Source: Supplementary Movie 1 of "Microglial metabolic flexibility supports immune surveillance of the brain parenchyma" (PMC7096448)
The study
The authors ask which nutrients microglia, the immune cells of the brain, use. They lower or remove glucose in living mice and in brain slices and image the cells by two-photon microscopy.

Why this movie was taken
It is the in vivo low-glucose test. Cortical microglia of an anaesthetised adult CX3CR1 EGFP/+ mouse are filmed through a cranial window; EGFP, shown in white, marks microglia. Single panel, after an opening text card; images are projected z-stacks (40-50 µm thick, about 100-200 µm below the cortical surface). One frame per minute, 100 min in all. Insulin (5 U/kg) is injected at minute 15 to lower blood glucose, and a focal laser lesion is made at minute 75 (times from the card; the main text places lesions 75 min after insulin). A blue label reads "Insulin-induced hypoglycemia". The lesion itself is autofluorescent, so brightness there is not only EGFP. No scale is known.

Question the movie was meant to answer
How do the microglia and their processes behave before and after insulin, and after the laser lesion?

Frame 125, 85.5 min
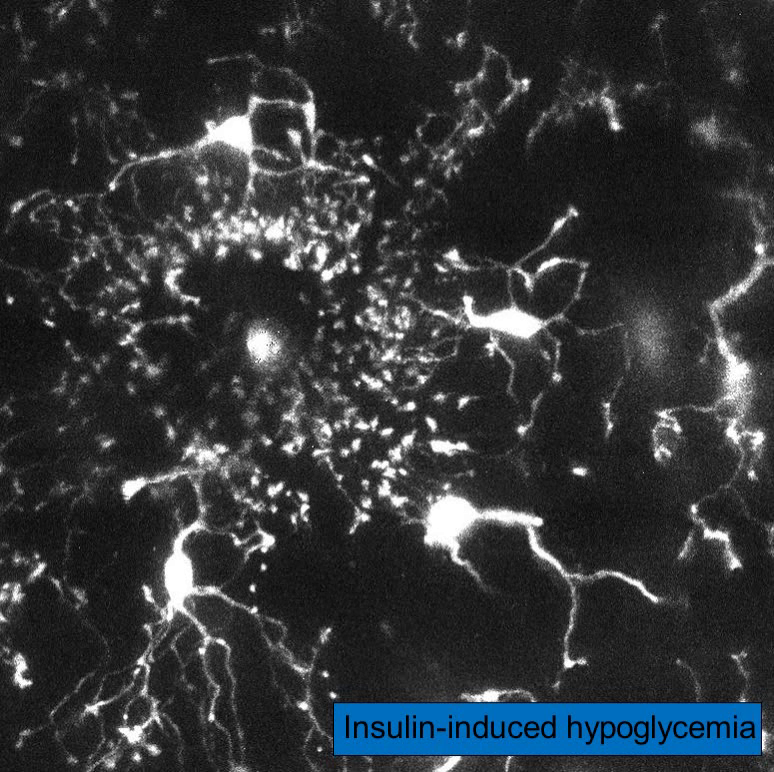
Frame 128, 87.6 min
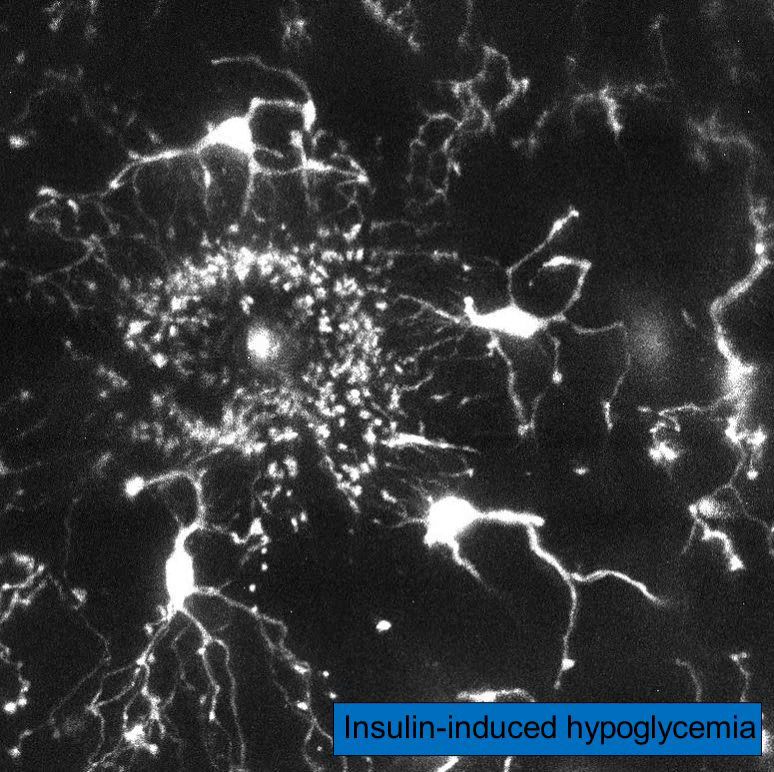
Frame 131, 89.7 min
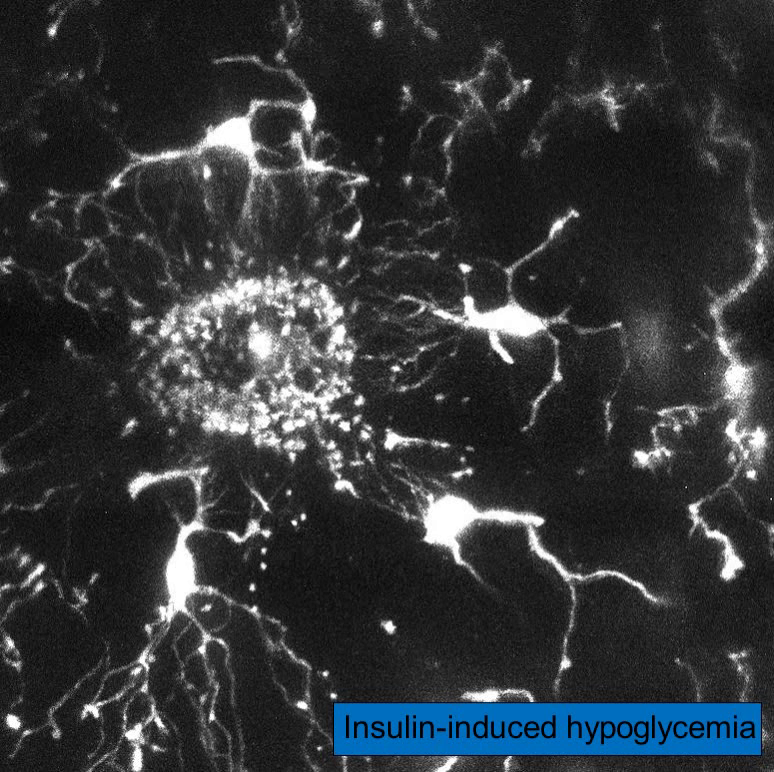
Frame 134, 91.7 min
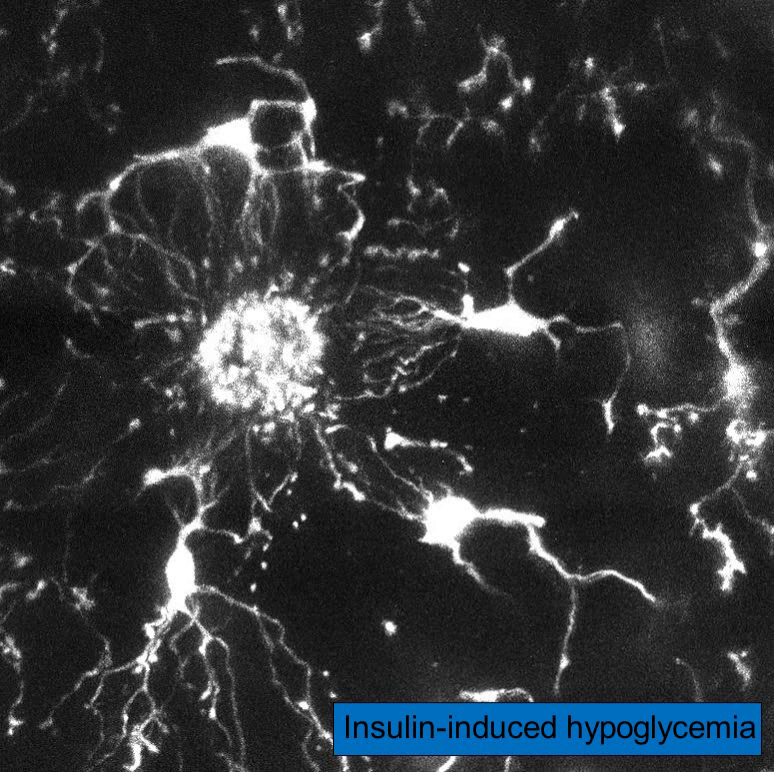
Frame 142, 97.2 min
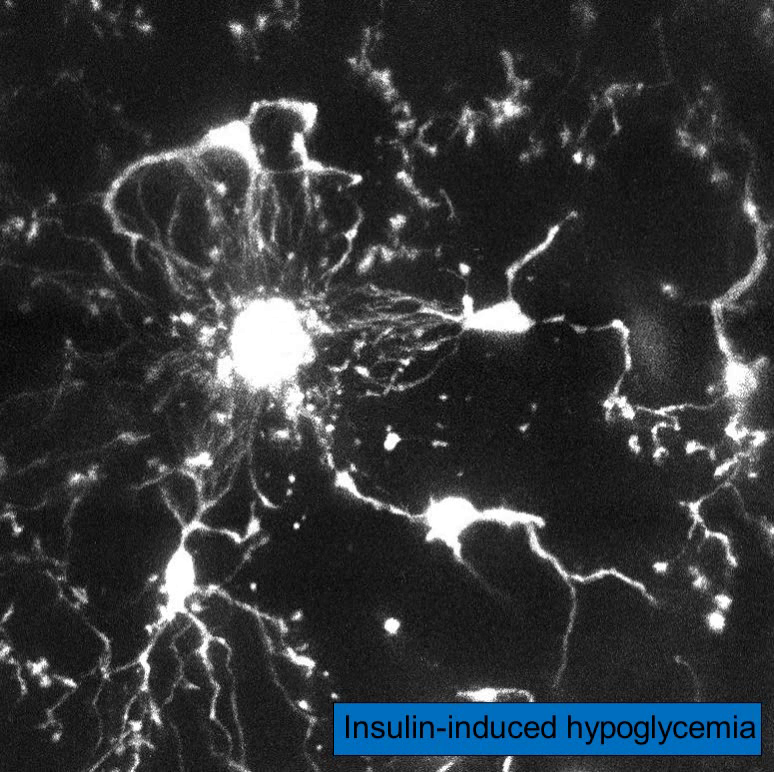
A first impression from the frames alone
A lesion-facing bulb stalls, loses its tail and remains as an isolated body. At frames 128-134 an elongated process has a bright head toward the lesion and a tail trailing away. The head stays almost in place while surrounding tips converge. Between 134 and 137 the tail disappears and the head becomes a compact body that stays put through 146. This looks like a microglial process being pinched off and abandoned (inference), which would leave cell fragments in the parenchyma. A tether that is too thin to see or outside the slab remains possible. My summary mentioned isolated spots but did not trace where one came from.

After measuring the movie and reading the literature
Microglial arms bead and leave still blobs behind
After a tiny laser wound, some arms of the brain's immune cells pinch into beads that stay still while the rest of the arm withdraws, but whether these blobs are really cut off is not shown, and a hair-thin thread reappeared once beside the largest one.

Not tested first: no raw z-stack, membrane reporter or bleaching is available, so severance can be neither proved nor refuted, and the headline body's parent cell is unknown.

What is seen is real. As microglial processes stream to the laser wound, bulbs gather at frames 124-127 into a rod with a bright head and a tail pointing away from the lesion. From 131 its lesion-facing edge stays within two pixels while the front closes from about 90 to 20 pixels' radius, with field drift below one pixel. The tail does not fade: it pearls. By 137 a compact body and beads remain, and the body stays to the end.

The first reader called this pinching off and abandonment. One frame speaks against that. At 138 a thread joins body and second bead: 16 of 18 gap columns stand above 45 grey levels, none at 137 or 139, and the gap mean exceeds the largest of the empty-field nulls. Either a tether existed below detection, or a filopodium regrew or another process crossed. Dark gaps in a projection therefore do not prove cutting. Summed signal also fell a third from 134 to 137, though saturation limits that number.

The event is not unique. I traced six processes in two movies, chosen because they were visible, not sampled. In this movie a second shaft breaks within a few minutes into three beads; one stays 22 minutes, two disappear. In Movie 3, a slice with normal glucose, four processes of one cell each leave a bead, one for ten minutes after its shaft withdrew. Low glucose is not required. Still beads rise from 2-3 to 7-13 per window here and from 1 to 5 in Movie 3; Movie 4 hardly rises (1 to 2); lesion-free Movie 2 has 0-1. Synthetic beads are recovered equally before and after, so an emptier field does not account for the rise. An earlier looser detector hardly separated the periods.

Best reading (0.6, inference): withdrawing processes leave anchored swellings on very thin threads, like retraction fibres. A thread was seen in only one of six. Shedding remains possible (0.3).

The paper measures only convergence; Fig. 2j contains the body, unmarked, and the Supplementary Information does not address it. Microglial migrasomes are known in culture. What is left as new is the in-tissue sequence beside a laser lesion, with title-and-abstract searches only behind that statement.

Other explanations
1) True severance and abandonment (about 0.3). For: dark gaps at 137 and 139; body persists 9 min; left-shaft gap between bead and lower process at background for about 20 min; two of three beads there vanish, as cut pieces that are taken up or move out might. Against: the 138 thread; no continuity test.
2) Axial exit: the object is a process turned along z, joined to a shaft outside the 40-50 um slab (about 0.1). For: only projections are available. Against: tails pearl in plane, and 5 other processes do likewise.
3) Artefact: drift, focus, splice, debris (<0.03). Against: drift <1 px; only a small frame-difference step at 137 (13.0 against 11.5-11.8 either side), with neighbouring cells unmoved; the body formed from moving EGFP processes.
4) Fragment held or taken up by another cell: not testable with one colour.

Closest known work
Nearest opened: PMC13572864 (passages). Stressed microglial cells make migrasomes along retraction fibres, by live imaging of cultured HMC3 cells; the authors say real-time tracking of endogenous microglial migrasomes in vivo remains difficult. Same: swellings left on thin fibres. New here: parent shafts bead and leave blobs in cortex in vivo and in slice, within minutes of a laser lesion, soma in place. Identity as migrasomes is untested.
Abstracts only: PMC9023195, PMC11473597 (migrasomes behind migrating cells); PMC13476746, PMC6513965 (two-photon microglial laser-lesion responses, abstracts do not mention beads); PMC1808448 (microglial degeneration in ALS rats).
Searches of titles and abstracts found no account in vivo, which cannot exclude mention inside papers.

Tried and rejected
First tether null was contaminated by another bright body and gave z of only 2.1 at 138; redone in an empty zone, where 59.6 exceeds the maximum of 50.2. A loose isolated-blob detector did not clearly separate before from after (22, 22, 19 against 28 per 25 frames); the strict still, round version does, checked for field emptying with synthetic beads. Movie 4 barely rises (1 to 2). The body at (390,630) was not used because its parent is not visible in plane. Movie 4 was too dense to trace. A hypoglycaemia-specific reading is rejected by Movie 3.

